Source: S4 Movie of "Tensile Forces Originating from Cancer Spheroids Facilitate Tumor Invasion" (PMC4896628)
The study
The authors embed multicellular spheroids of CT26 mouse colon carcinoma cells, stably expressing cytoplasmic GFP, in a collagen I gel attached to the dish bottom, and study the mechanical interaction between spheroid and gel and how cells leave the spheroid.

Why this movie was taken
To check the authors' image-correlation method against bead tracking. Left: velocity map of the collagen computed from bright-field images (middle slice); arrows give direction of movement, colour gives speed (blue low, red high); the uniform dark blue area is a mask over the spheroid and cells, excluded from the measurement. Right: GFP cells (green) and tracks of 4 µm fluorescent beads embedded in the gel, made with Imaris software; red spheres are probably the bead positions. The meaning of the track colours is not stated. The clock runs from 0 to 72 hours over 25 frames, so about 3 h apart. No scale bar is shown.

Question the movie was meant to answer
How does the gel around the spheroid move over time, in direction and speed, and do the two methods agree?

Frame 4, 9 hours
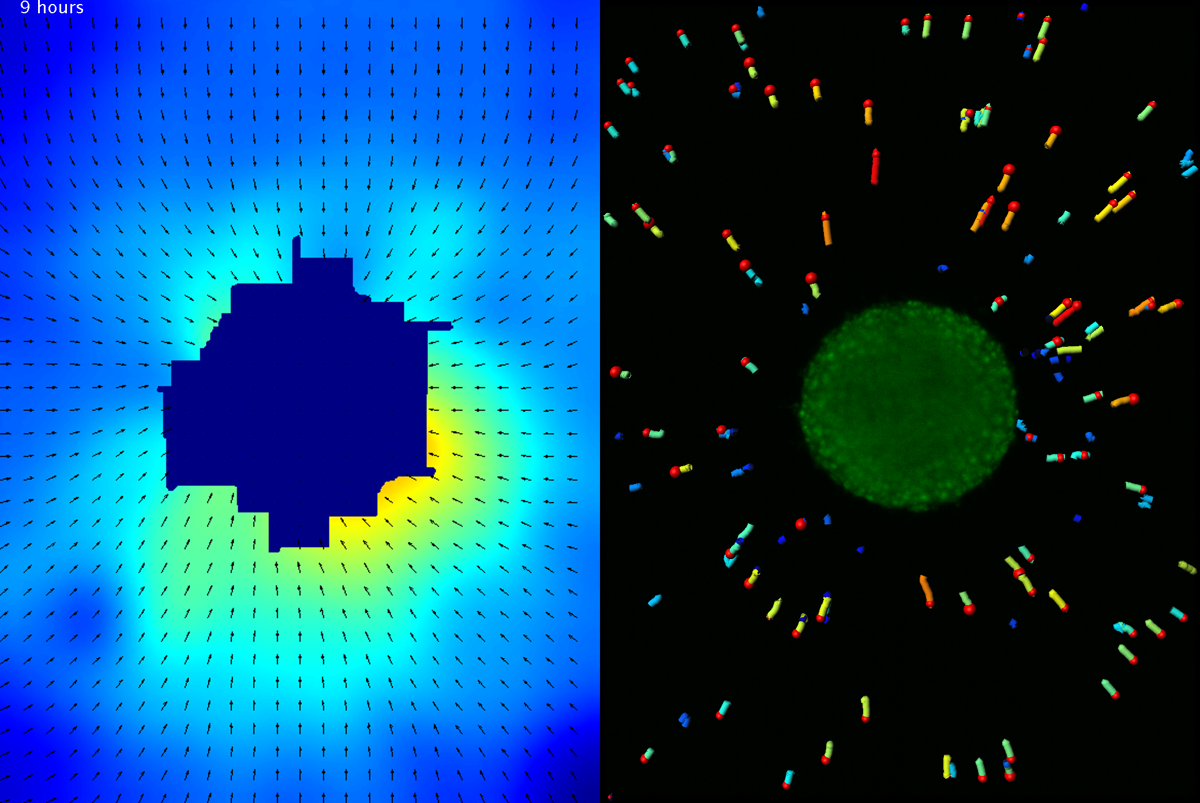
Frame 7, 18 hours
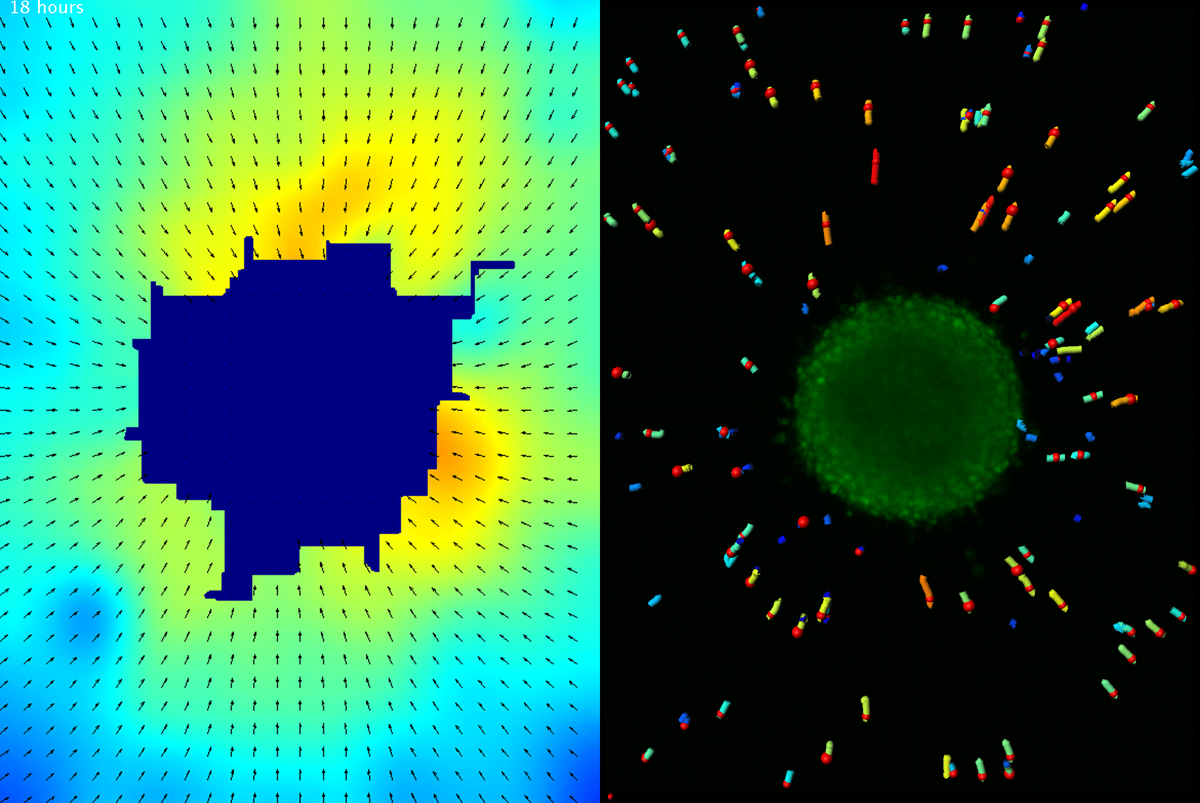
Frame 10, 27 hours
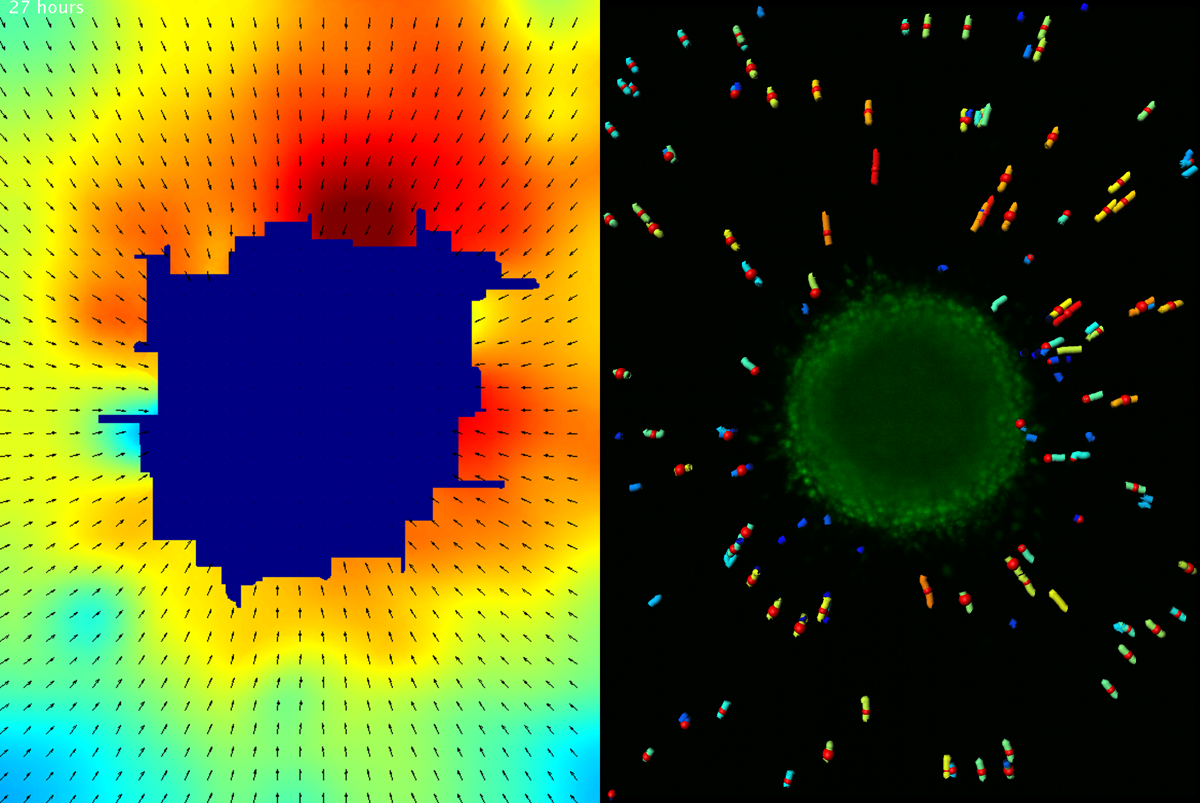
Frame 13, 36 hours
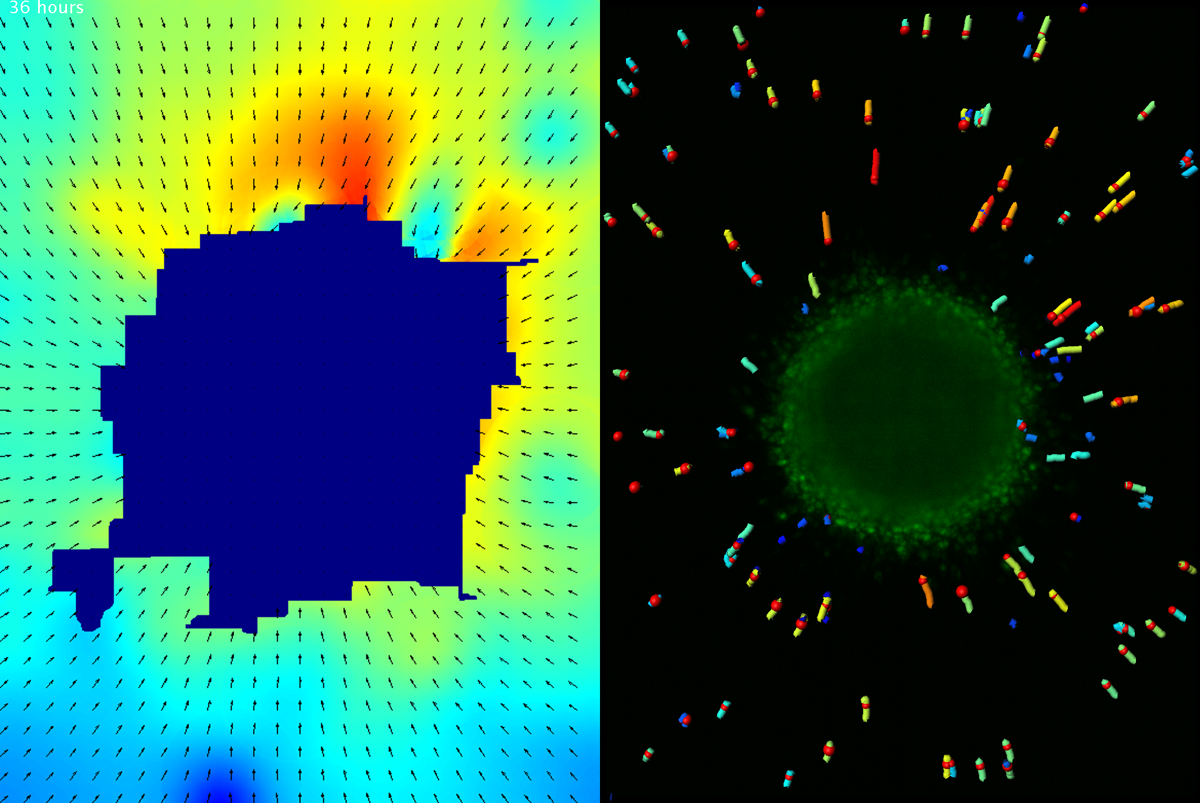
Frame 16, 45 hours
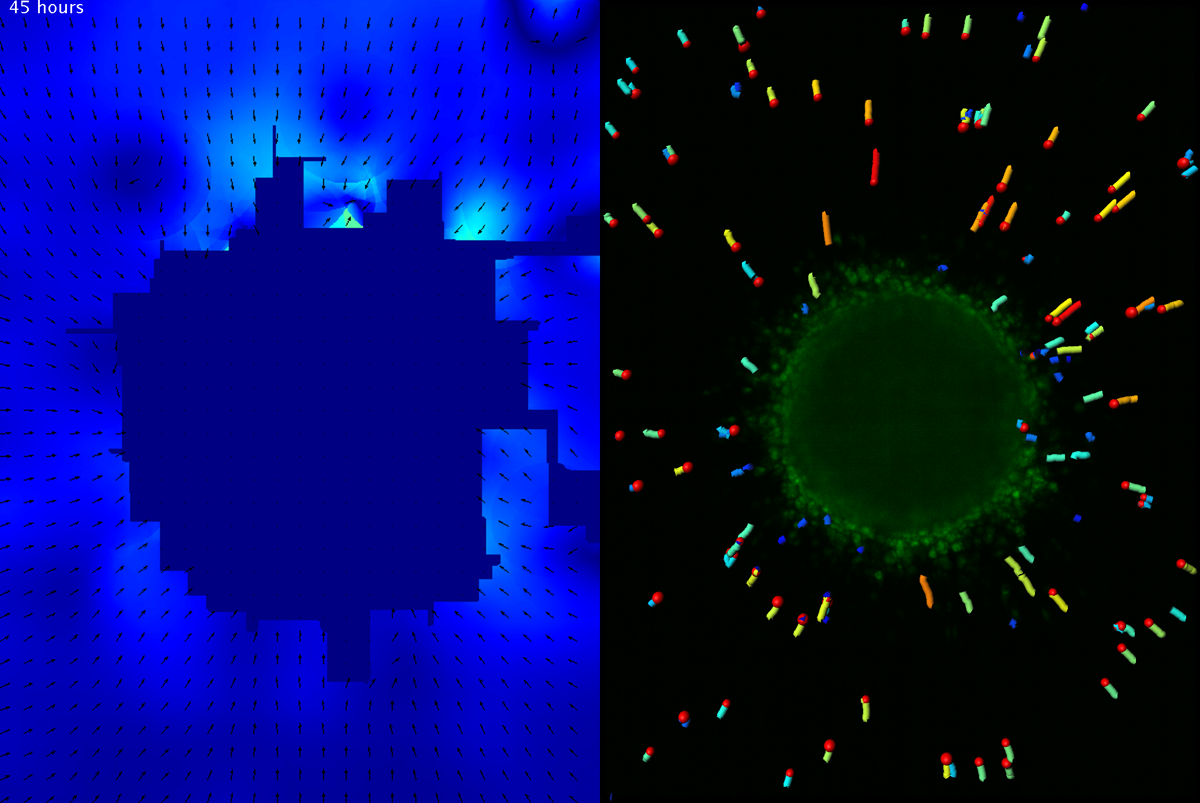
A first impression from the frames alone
Inflow becomes long-ranged and plume-shaped instead of falling off quickly with distance. Frames: at 0 h the speed falls steeply from the rim to almost nothing far away. By 24–30 h the fast zone above the spheroid extends as a broad plume to the field edge, while the lower corners lag. The normalised spatial profile therefore changes, not only its amplitude. Established knowledge: fibrous collagen that aligns and stiffens in tension carries force farther than a linear elastic gel. Inference: a tension-aligned sector could explain this, but so could a nearby free gel edge, partial detachment from the dish, or another contracting body outside the field. Detachment would also help explain poor recovery of displacement.

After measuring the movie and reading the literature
Gel inflow reaches farther; plume not in raw data
In one tumour spheroid the inward pull on the surrounding collagen reaches relatively farther by the second day than at the start, but the upward plume in the published speed map behaves like a uniform shift of the images and is mostly missing from the raw pictures and beads at the hours when the map shows it.

No dish-bound bead, fibre image or second spheroid was available, so neither the cause of the plume nor that of the flattening could be tested. What follows is one specimen.

The first reader saw gel inflow change from a steep fall-off to a broad upward plume by 24-30 h and suggested a tension-aligned sector. The plume is in the published colours, but at 27 h the top exceeds the bottom by the same amount at all radii (half-difference 29-34 colour units). That is what a uniform translation adds to a symmetric inflow. Longer-range transmission would instead make the top fall more gently, and near-to-far slopes, which translation cannot alter, are alike above and below (bright field 0.31 and 0.36 px/100 px).

Movie S3 is the same spheroid (67% of beads match after a vertical flip). From 18 to 33 h its top gel is faster in only 3 of 14 bins, and at the map's peak in 0 of 7. One added translation raises agreement between my field and the map from 0.33-0.49 to 0.89-0.95 in 5 of 5 frames. Against a pure display fault, the raw top is faster in 7 of 7 bins at 33-42 h, S4's beads agree, and fitted translation swings from upwards to downwards in every analysis. So a uniform offset is well supported, whereas registration rather than real slip is only my preferred cause; the authors used StackReg. The bead panel of S4 is upside down relative to the map, so its halves cannot be compared by eye.

What survives is flattening of the inflow. With translation removed and R>190 px, the exponent falls between 3-12 h and 27-36 h in 4 of 4 sector-method pairs; overall from 1.44 [1.13, 1.76] to 0.66 [0.49, 0.88] for beads and 1.11 to 0.53 for bright field. Beyond 250 px it is weaker: bead intervals overlap and the bead top barely changes (0.99 to 0.90), though bright field still falls. A fixed exponent plus constant inward speed fits equally well, so stiffening is a candidate, not a result.

The source paper says the contraction zone expands over time with tangential variations and shows this in Fig 3B; I found no decay curve. Mark et al. 2020 report progressive flattening around contracting spheroids and attribute it to strain stiffening. The surviving part is therefore known in kind. Only a speed-based value in one CT26 specimen is left as new. A wide field with dish-bound beads would separate camera drift from slip.

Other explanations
(a) Tension-aligned upper sector carrying force farther. Against: near-to-far slopes, which a translation cannot alter, match at frames 10-13 (bright field 0.31 top, 0.36 bottom; beads 0.47, 0.49 px/100 px). For: at R>250 px the bead slope is steeper, not gentler, at the top (0.46 against 0.31), so even this does not help it. Likelihood 0.05.

(b) Real bulk slide, free edge or partial detachment. For: the offset is uniform, it swings the same way in all analyses, and raw data show a top excess at 33-42 h. Against: its size differs between the map and both bead analyses of one specimen. The debris moves more slowly than gel nearby, but its depth is unknown. No dish-bound bead exists to test it. Likelihood about 0.25 as main source of the offset.

(c) For the flattening, a near-constant added inward speed from other contractile bodies or scattered cells. Fixed exponent plus constant fits as well as a free exponent (bead cost 34.1 against 33.9). Likelihood about 0.25.

(d) For the flattening, scaling in registration: fixed exponent plus dilation fits nearly as well (34.5 against 33.9), so fit quality does not exclude it. Likelihood 0.05-0.1.

(e) Smoothing of the correlation field: beads flatten too at R>190 px. Unlikely as sole cause.

(f) Less screening by the dish through debonding: untestable here, about 0.1.

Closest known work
Nearest: PMC7192581 (Mark et al. 2020, eLife; opened, passages). Spheroids in collagen; deformation exponent -2 at low pressure approaching -0.2 near the surface at high pressure; measured "progressing flattening of the deformation field" over 24 h, attributed to strain stiffening; cites the source paper. Same: the distance profile flattens as contraction builds. Differs: cumulative displacement rather than speed, other cell types, fitted gel model. Left as new: only a speed-based value in one CT26 specimen.
PMC11069407 (opened, passages): glioblastoma spheroids, inward far-field gel motion, poroelastic model; no exponent change in the passages read.
Listing only: PMC2711623, PMC7854660, PMC6478854.

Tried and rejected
Map displayed flipped: rejected as a general account (early frames unflipped r=0.85 against -0.27, debris on the slow spot), although frames 8 and 9 correlate better flipped (0.68, 0.80 against 0.44, 0.09); a translation then explains these too. GFP against bright-field texture could not settle orientation; bead matching did. Fixed-exponent-only models fit worse late (bead cost 41.6 against 33.9), but adding a constant or dilation rescues them. The single-frame translation fit at frame 11 failed (r=0.68), and frames 15-16 fit poorly at every window. Per-sector far/near ratios without removing translation depend on the frame of reference: the map's top is constant (0.84, 0.83), but in my raw field the top flattens more than the bottom, so I do not rest the argument on them. Debris and spheroid both move, so neither is a fixed landmark. S2 and S7 unusable for the far field.

